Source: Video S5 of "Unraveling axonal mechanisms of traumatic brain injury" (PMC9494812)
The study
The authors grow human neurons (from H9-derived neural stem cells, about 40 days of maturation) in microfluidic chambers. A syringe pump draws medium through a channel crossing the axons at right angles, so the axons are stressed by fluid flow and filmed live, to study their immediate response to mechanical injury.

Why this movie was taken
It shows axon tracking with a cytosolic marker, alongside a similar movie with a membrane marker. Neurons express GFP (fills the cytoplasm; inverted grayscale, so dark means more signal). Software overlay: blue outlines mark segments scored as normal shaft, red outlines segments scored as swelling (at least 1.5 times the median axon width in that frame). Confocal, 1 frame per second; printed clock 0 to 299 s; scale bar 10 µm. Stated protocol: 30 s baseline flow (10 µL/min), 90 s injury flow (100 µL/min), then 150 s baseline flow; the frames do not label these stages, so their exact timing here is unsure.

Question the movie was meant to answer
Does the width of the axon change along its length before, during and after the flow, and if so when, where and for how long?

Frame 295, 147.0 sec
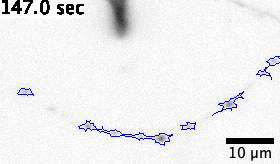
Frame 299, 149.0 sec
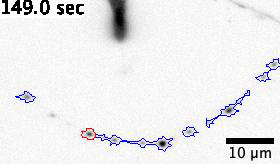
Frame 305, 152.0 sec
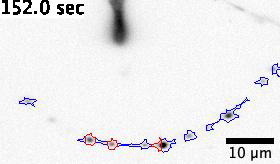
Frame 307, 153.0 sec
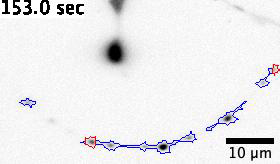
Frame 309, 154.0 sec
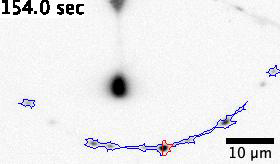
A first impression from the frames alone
Beading begins with loss of anchorage, not with the first load or slow bending. Seen: the shaft bows under load for over a minute and keeps its calibre until 141.0 s. It slips from its contacts from about 139 s, beads appear at 141.5 s, and by 142 s they line much of both flanks. Established: tension-driven pearling can be fast, and the actin-spectrin lattice buffers stretch. Inference: adhesion failure transfers load suddenly to the shaft and pushes it past a tension or strain-rate threshold, so adhesions may set whether a given flow causes swelling. Cargo pile-up is too slow to explain this onset.

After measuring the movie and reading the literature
Axon beads within seconds of breaking loose
One human axon pushed sideways by flowing fluid bowed for more than a minute without obvious beading and then turned into a string of beads within about two seconds of tearing free, but in neither of the two other readable movies did breaking loose bring on such an immediate string of beads.

The test this idea needs, changing adhesion at fixed flow, cannot be run here, and the one available test, repetition, came out against a general rule: 0 of 2 other readable movies show beads straight after release.

In the main movie the observation stands, for one axon. The shaft lies across a flow channel, held at a crossing near a cell body and at a kink to the right. Until 139 s it bows about 5 µm, while its left flank lengthens under 1% and its distal right segment not at all. The kink frees at about 140 s and the crossing at 141-142 s. Strict bead counts are 0-1 in 21 of 22 sampled frames up to 141.0 s, then 7 and 9. A looser count by segment places beading in the right segment at 141.0 s and in the left flank at 142.0 s, each close to the failure of its own contact. The counts are noisy, slight bumps appear from 140.0 s, and some beads may start at lumps already there. Lengthening at onset is a few per cent of path within the frame, which is not true strain.

The clock needs correcting. Fig 2C shows this axon with labels about 30 s earlier than the movie clock, so beads form about 81 s into injury. Fig 1B puts the flow near its plateau by then, which weakens a sudden surge as the cause.

S6 is the counter-case. Its axon breaks loose at 65-69 s and sweeps far with no rise in bead count over the next seconds; swellings come later and are shown in Fig 3B. Coarse sampling and blur could hide a brief train. Early release at low flow without beads, followed by swellings at higher flow, points to load level as well as release. Fig 1I agrees: more flow, more swollen axons. S4 swells mainly at existing varicosities, tethers and kinks.

My reading is that release under high load precipitated beading in this axon (about 0.6); as a rule it is unlikely (about 0.1). Seen: timing in one axon. Untested: cause, tension, adhesion. The calcium argument is weaker than the text suggests, since Fig 3F shows low bars for two blockers during injury.

The paper shows before and after panels but, where I read, never ties onset to release. The nearest opened paper, PMC8785443, already reports flow beading within 5 s and models bonded axons. A useful next step is to align onset with release in the 13 axons of Fig 2D.

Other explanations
1) Load level is the common cause: rising flow first breaks contacts and also beads the shaft when stress is high enough (about 0.28). For: flow climbs through most of the 90 s (Fig 1B); swollen axons rise from about 20% at 50 µL/min to nearly 80% at 100 µL/min (Fig 1I); S6 released early, when flow was still low, and swelled later; the soma in the main movie stretches at the same time. Against: flow near plateau at onset, and beads follow release within 1-2 s.
2) Accumulated calcium or cytoskeletal signalling reaching a threshold (about 0.09). For: mean onset about 50 s into injury, and Fig 3F bars for gadolinium and CGP37157 during injury look much lower than control, although the text says no blocker affected formation during injury. Against: onset tied to the mechanical jump.
3) Segmentation or focus revealing beads already present (about 0.03). For: early bumps and pre-existing lumps near the left edge and distal right. Against: dark lasting beads with thinned shaft between.
4) Cargo pile-up: too slow (inference, below 0.01).
Strain and strain rate cannot be separated.

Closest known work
Nearest, opened: PMC8785443 (passages). Fluid puffing beads cultured axons in 5 s or less; 50% uniaxial strain was needed for rapid beading; the axon is modelled as firmly bonded to the substrate. Same: fast flow-induced beading. Differs: credits transverse compression and does not align onset with release; its bonded-axon model implies that release is not required. Left as new: only the timing of onset against contact release in one axon.
PMC7886671 (opened, passages): review of rapid reversible varicosities and stretch thresholds; no passage found on contact release.
PMC7190353 (opened, passages): spectrin lattice buffers tension; some axons pearl after nocodazole, citing Datar et al. 2019, which I did not open.
PMC9406316 (opened, search terms gave no match; abstract opening): surroundings alter axon diameter.
Not opened, search openings only: PMC11706780 (membrane mechanics and nanopearling); PMC13342227 (force to detach neurites).

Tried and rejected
The first path trace jumped to the soma at 139.5-141.5 s and was dropped. Whole-frame path length is also unreliable: the middle segment picks up side branches (60.2 µm at 135.5 s, falling back to 59.1), so the whole-frame jump in a check is not used and only the left and distal right segments are. Interior brightness was uninformative under the overlay. Red area and outline width in S4 and S6 are noisy; the adapted counter in a check detects the main-movie beads (0 at 139.0, 9-12 from 141.5 to 143.5 s) but gives 10 in S4 at 71 s from broken outlines, so S4 rests mainly on viewing. The stated 30-120 s injury window was rejected for this movie clock.

